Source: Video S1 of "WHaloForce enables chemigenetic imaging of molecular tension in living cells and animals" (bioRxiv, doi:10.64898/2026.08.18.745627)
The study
The authors build a HaloTag-based sensor whose bound dye is quenched by a nearby tryptophan. Force is meant to relieve the quenching and lengthen the dye's fluorescence lifetime. They insert it into force-bearing proteins in cells, mouse tissue and C. elegans.

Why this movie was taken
It tests the sensor in vinculin (Vin-WF), a focal adhesion protein, in live mouse NIH-3T3 fibroblasts spreading on fibronectin. Left, DMSO control; right, 5 μM Y-27632 (ROCK inhibitor), present from before seeding. Vin-WF is labelled with JFX554 dye. Colour is intensity-weighted mean lifetime, 2.0 ns (blue) to 3.0 ns (red). Dashed orange outlines mark overexpression aggregates, excluded from measurement. The plot below tracks mean lifetime within focal adhesions (cyan, DMSO; magenta, Y-27632). The sequence plays twice: full-field images, then only the focal-adhesion pixels used for measurement. One frame every 5 min; clock in h:min, 0:00 to 2:05. Scale bar 10 μm.

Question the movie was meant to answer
How does Vin-WF lifetime at focal adhesions behave over time as cells spread, and does ROCK inhibition affect it?

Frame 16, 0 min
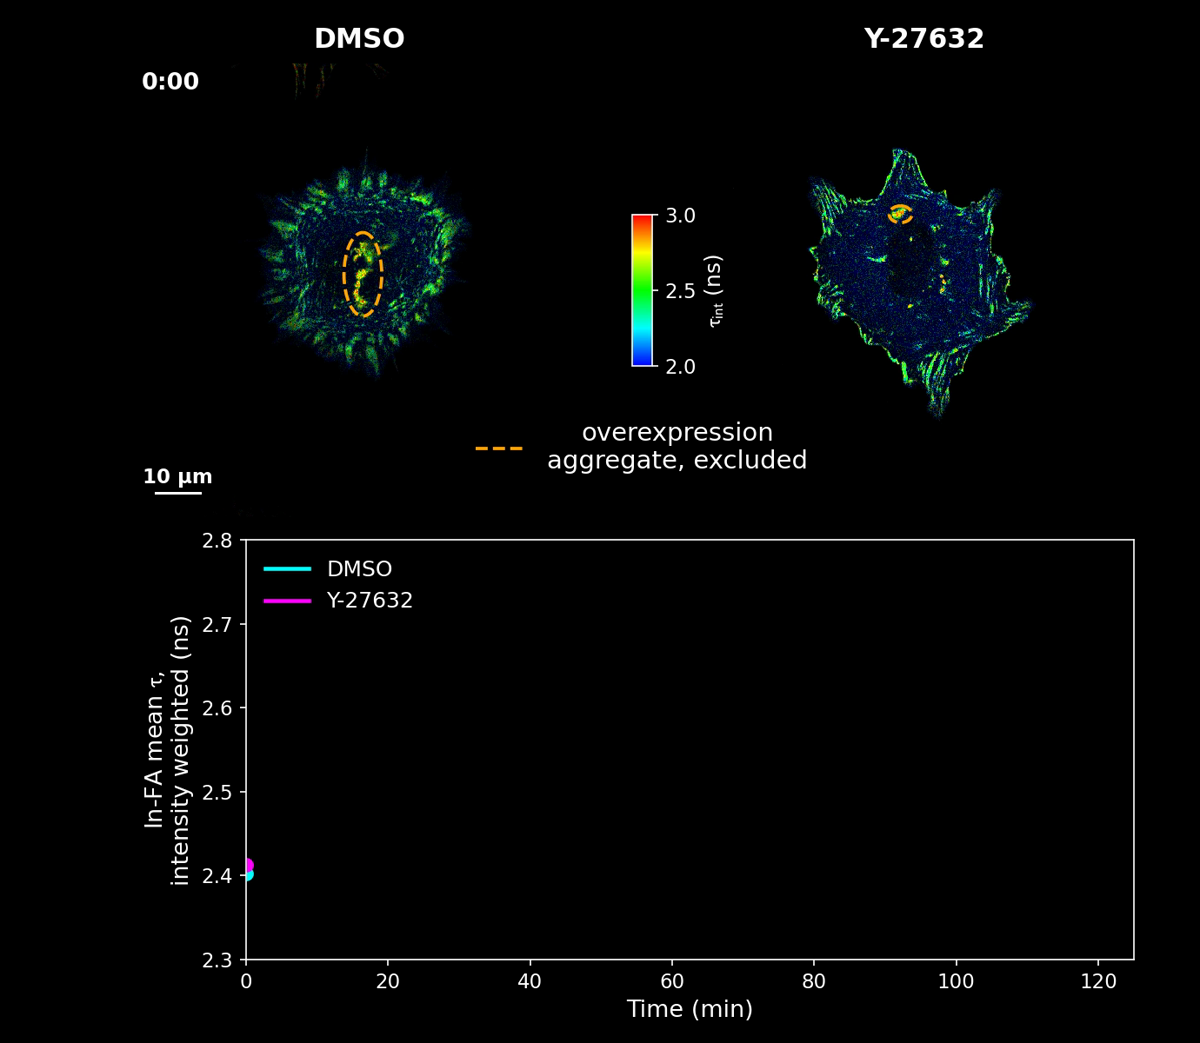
Each fibroblast is gripping fibronectin through focal adhesions, where integrins bind the matrix outside and talin links them to actin inside. Vinculin bridges talin to actin and reinforces that link as it carries load. Myosin II pulls on the actin, and ROCK normally boosts that pull by promoting myosin light-chain phosphorylation, while actin polymerisation also pushes the edge outward and drives actin rearward over the adhesions. With Y-27632 in place since before seeding, the experiment asks whether vinculin tension, read as longer Vin-WF lifetime, builds during spreading and how much of it needs ROCK.

Both cells have already attached and assembled adhesions. In the DMSO cell, Vin-WF marks radial plaques around a roundish margin, with smaller patches further in, a pattern typical of isotropic spreading. The inhibited cell has slender adhesions along its edge and in pointed protrusions, so adhesion assembly here has proceeded despite the drug. Vin-WF in its cell body sits near 2.0 ns, probably mostly unloaded cytosolic vinculin, whereas its adhesions read longer. Mean adhesion lifetimes are nearly equal, about 2.40 ns in DMSO and 2.41 ns with Y-27632, so no ROCK-dependent difference is evident yet. The excluded aggregates also have long lifetimes, a caution that crowding or misfolding might lengthen lifetime without adhesion force.

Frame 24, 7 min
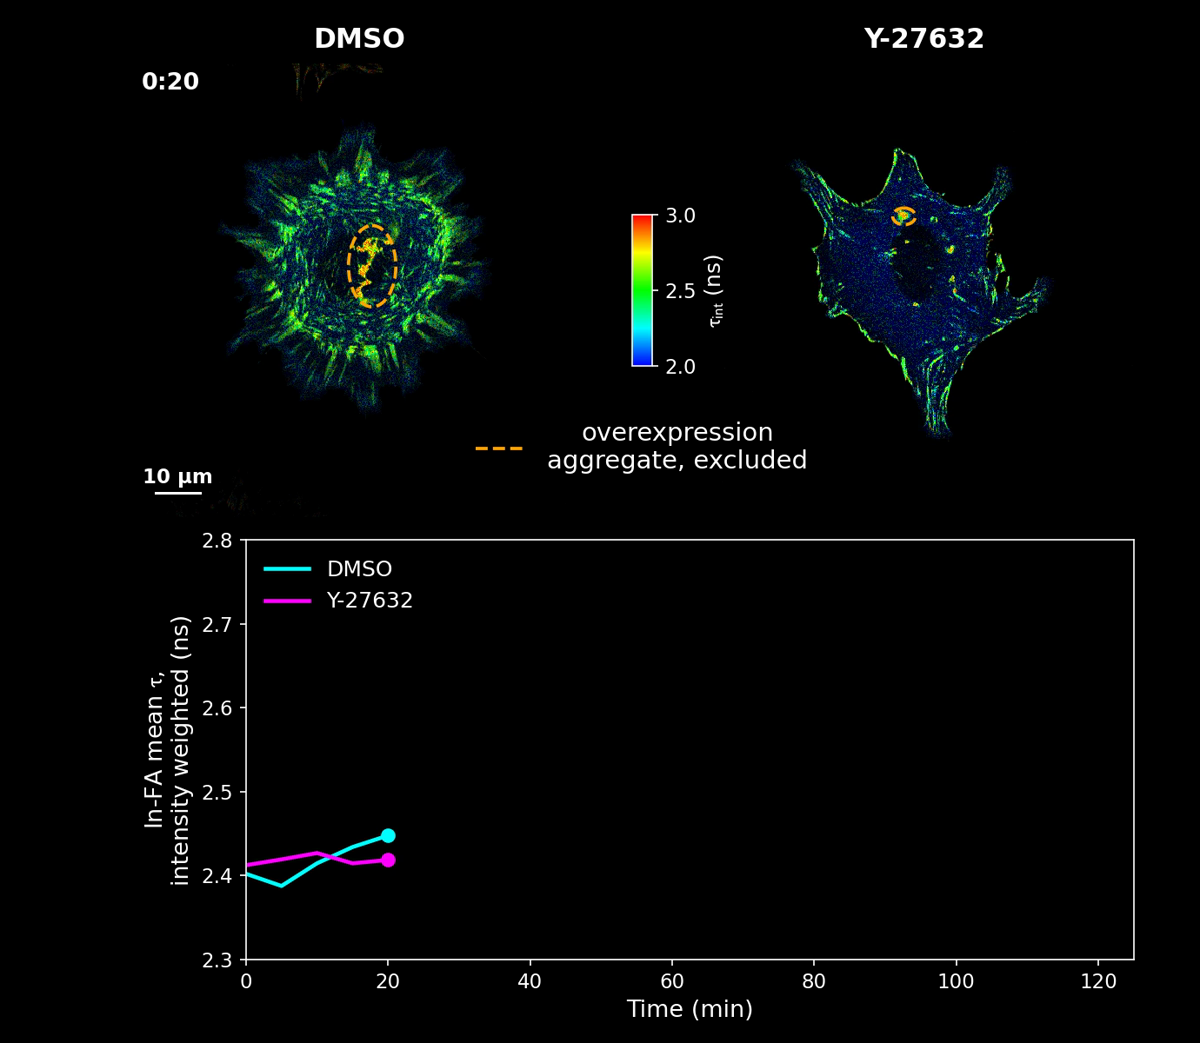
By the movie's clock, 20 minutes have passed, and the DMSO fibroblast is spreading in all directions while its adhesions mature. It pushes thin, pointed lobes past its original adhesion ring. Vin-WF at their outermost margin is faint and short-lived, probably mostly unloaded cytosolic vinculin. Behind the margin, the radial plaques lengthen into streaks, probably as integrins engage new fibronectin and the attached actin flows or is pulled rearward. Mean adhesion lifetime dips to about 2.39 ns at 5 min, then climbs to 2.45 ns, fitting a gradual rise in vinculin load.

The ROCK-inhibited fibroblast mainly extends its narrow corner processes, and its adhesion lifetime stays near 2.41–2.43 ns. Protrusion therefore continues with the drug present, without a matching lifetime rise. The curves have crossed, but the gap is only about 0.03 ns between two single cells. Denser adhesions containing less cytosolic vinculin could also lengthen the DMSO mean without more force per molecule.

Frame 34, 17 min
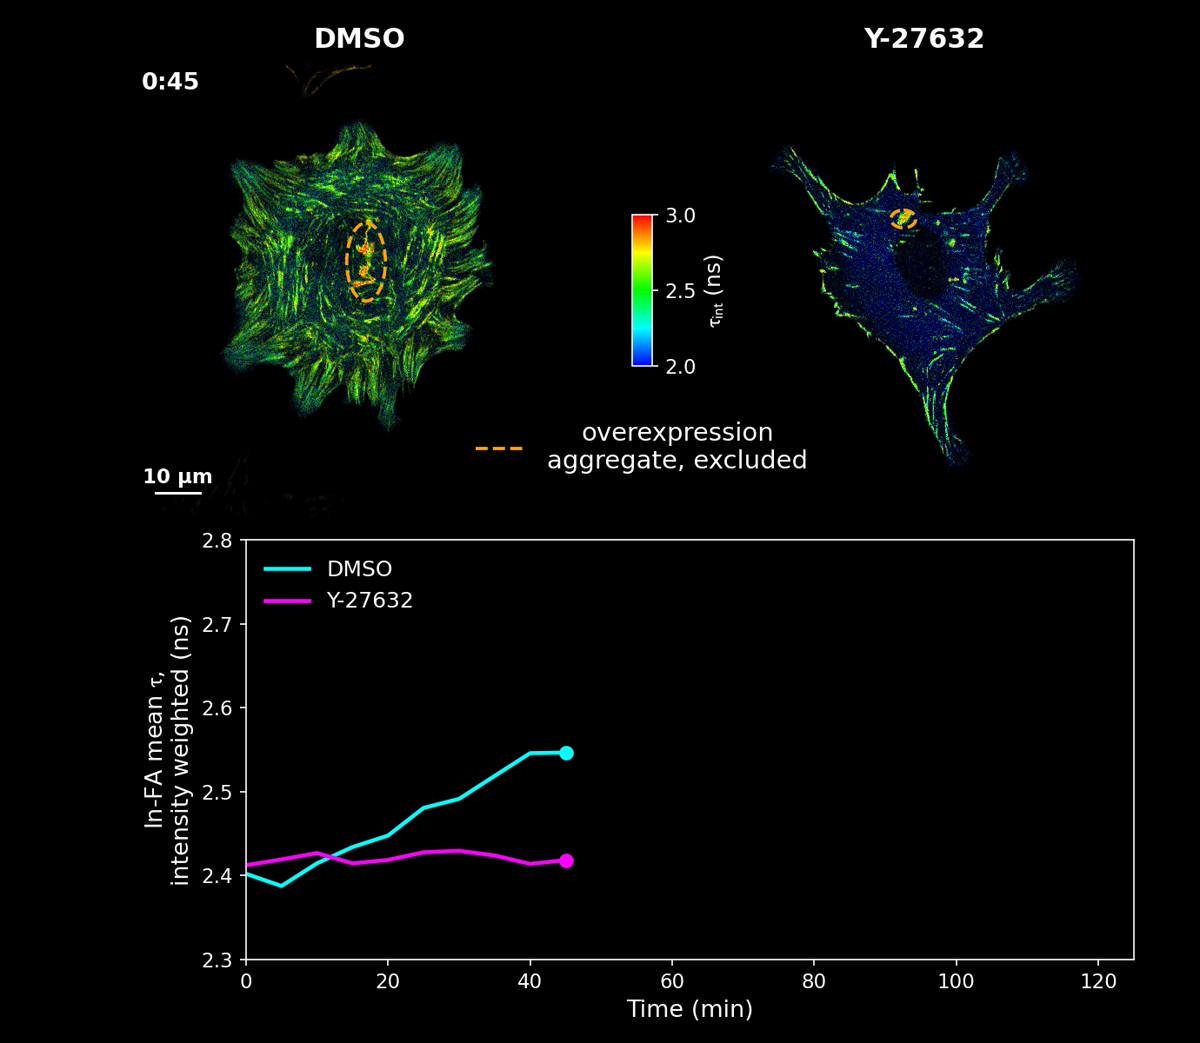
The DMSO fibroblast is now assembling and loading adhesions more than it is enlarging its footprint, probably as myosin II contracts an increasingly organised actin network. Its area grows only about 12%, while long vinculin streaks multiply, fill the formerly faint margin and run around the nucleus, perhaps along circumferential actin bundles. Mean adhesion lifetime rises from 2.45 to about 2.55 ns by 0:40, then pauses for one time point. Many individual streaks also read longer, so a few extreme adhesions do not explain the rise. However, the dim Vin-WF between adhesions lengthens by a similar amount, from about 2.15 to 2.29 ns. It may include fine adhesions or actin-bound vinculin too small to resolve, or the dye's surroundings may be changing throughout this cell.

The ROCK-inhibited fibroblast lengthens several processes, draws back its top corner and gains slender adhesions beneath its body, yet its adhesions stay near 2.42 ns and its diffuse Vin-WF near 2.05 ns. Adhesion remodelling alone therefore does not raise the signal here. The gap, now about 0.13 ns, fits ROCK-dependent loading, but this is still one cell per condition. The inhibited adhesions still exceed their cytosol, perhaps reflecting residual force or a conformational or environmental effect of binding.

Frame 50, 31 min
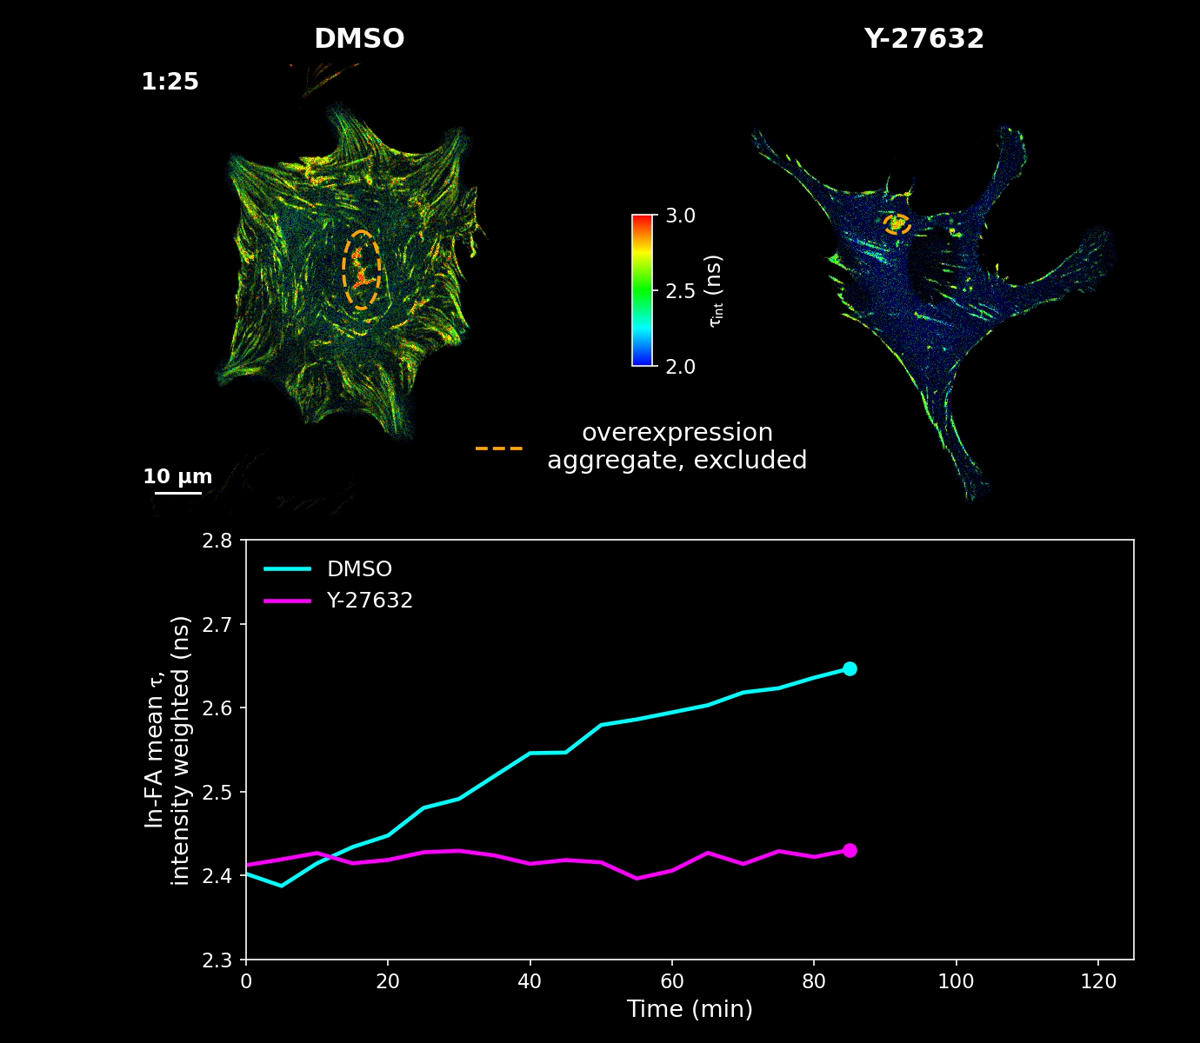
The DMSO fibroblast is shifting from all-round spreading to a tensed, polygonal shape, probably because contractile actin bundles now pull between fewer strong anchor points. Its area barely changes while its many lobes resolve into several corners with long vinculin streaks fanning into them, and the edges between draw inward. One side retreats, leaving vinculin streaks beyond the main margin, and the adhesions around the nucleus become sparser. Mean adhesion lifetime steps up to about 2.58 ns at 0:50, then climbs more slowly to 2.65 ns, as expected if contractility and adhesion strength are nearing balance. Long-lived Vin-WF is spread from the margin well into the cell, and the outermost corner tips read shorter than plaques behind them, so the highest readings are not at the extreme periphery.

The ROCK-inhibited fibroblast keeps extending its processes, yet its lifetime only wavers between 2.40 and 2.43 ns. Its flatness argues against a drift shared by both cells, but not against a change peculiar to the DMSO cell, whose diffuse Vin-WF and aggregate have also lengthened since 0:00. Its edges are also concave, so shape alone does not report ROCK-driven tension. The gap, now about 0.22 ns, fits ROCK-dependent vinculin loading, though a cell-wide contribution is likely.

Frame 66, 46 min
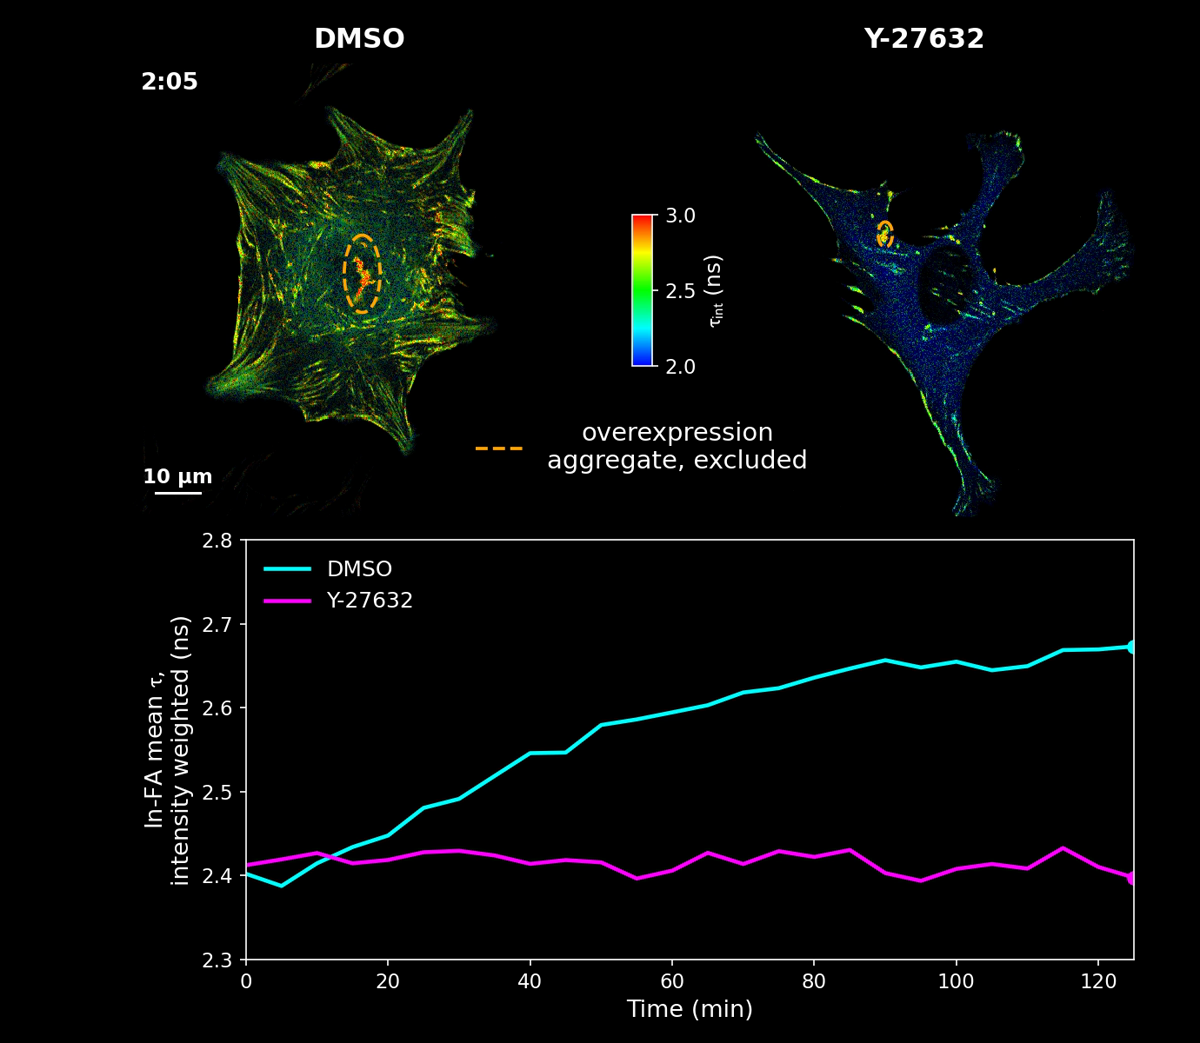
The DMSO fibroblast is approaching a mechanical steady state, in which contraction and anchorage probably nearly balance while adhesions keep turning over. Mean adhesion lifetime holds at 2.65–2.66 ns until 1:50, then edges up to about 2.67 ns, so most of the rise came earlier. Its shape still changes: corners sharpen, edges between them hollow further, and one side grows a new point. The adhesions ringing the nucleus thin out but some arcs persist, while long streaks converge on the corners, probably along contractile actin bundles. Diffuse Vin-WF now reads about 2.39 ns, against 2.09 ns at 0:00 and 2.07 ns in the inhibited cell. The excluded aggregate has lengthened too, from about 2.69 to 2.82 ns. Since an aggregate is unlikely to bear adhesion tension, some of the adhesion rise probably reflects a change throughout this cell, such as the dye's surroundings.

The ROCK-inhibited fibroblast extends its lower process and broadens another tip lined with adhesions, while one flank withdraws past its plaques. Its lifetime only fluctuates between 2.39 and 2.43 ns, so it can still move its edges and remodel adhesions without progressive lengthening. The gap of about 0.27 ns fits ROCK-dependent vinculin tension within this pair of cells, but adhesions exceed their own diffuse signal by no more in the DMSO cell (about 0.28 ns) than in the inhibited one (about 0.33 ns).

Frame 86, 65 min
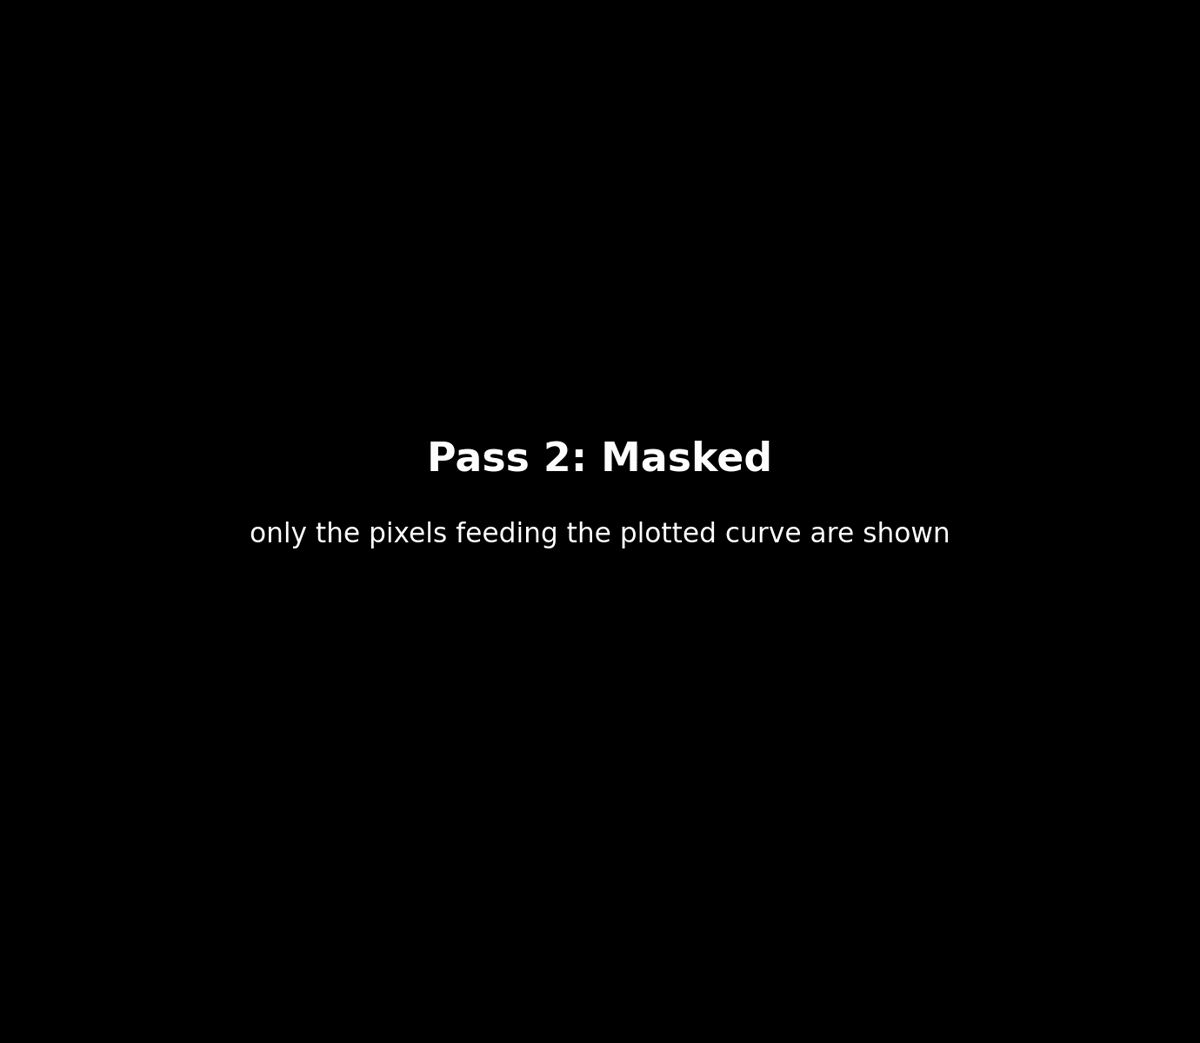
Neither fibroblast is in view here: the first pass ended at 2:05, and a title card introduces a replay limited to the pixels that feed the lifetime curve. The cells therefore show nothing new, and the last biological state remains a DMSO cell with adhesions near 2.67 ns and a ROCK-inhibited cell near 2.40 ns.

The masked replay can show whether longer lifetimes spread across many plaques or come from a few, and whether the measured adhesions shift toward the corners as the cell tenses. It cannot show that the rise is confined to adhesions, because it hides the diffuse Vin-WF and the aggregate, which also lengthened in the DMSO cell during the first pass. Nor can it fully separate loaded from unloaded vinculin, because each adhesion pixel probably still includes some cytosolic or weakly engaged molecules. It is also the same pair of cells, so agreement between passes would not be independent evidence for ROCK-dependent tension.

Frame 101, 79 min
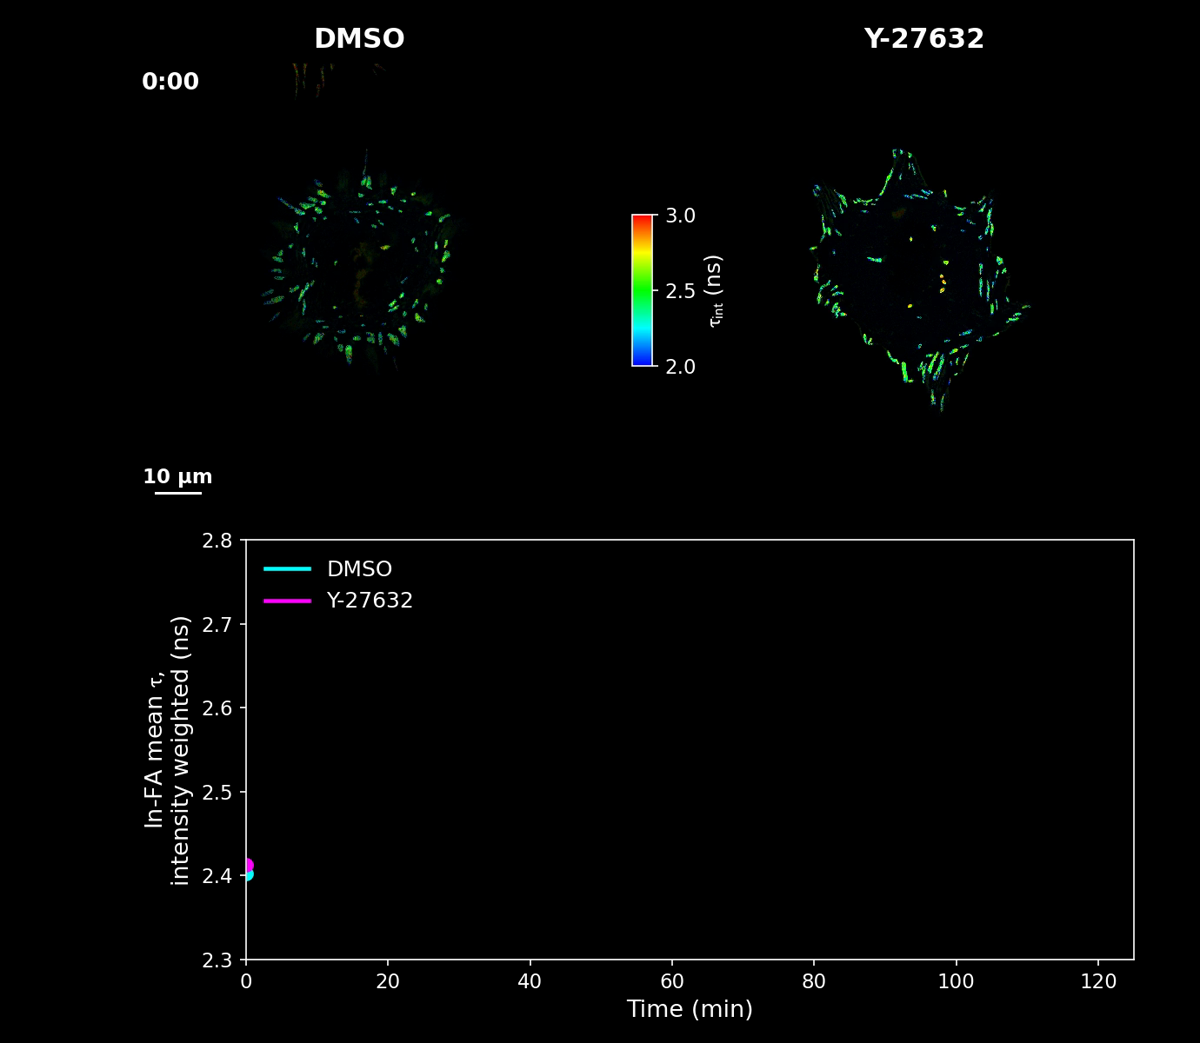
The replay returns both fibroblasts to 0:00, when their adhesions have formed but Vin-WF reports no ROCK-dependent difference. With most of the cell body masked out, the DMSO cell's vinculin lies in a ring of short radial plaques with smaller patches further in. The inhibited cell's vinculin lines its edges and pointed processes. The means match (about 2.40 and 2.41 ns), but the populations differ: nearly all DMSO plaques average about 2.3–2.6 ns, whereas inhibited ones range from about 2.25 to above 2.7 ns. That spread probably reflects uneven vinculin engagement or load, along with variable cytosolic signal and measurement noise.

A few compact spots beneath the inhibited cell's centre read nearer 2.7–2.8 ns and remain bright in the mask. They could be small central adhesions, but may instead be residual aggregates. Leaving out the central pixels would lower the inhibited mean by about 0.04 ns, so the apparent match at the start depends partly on them. They would not create the later DMSO excess.

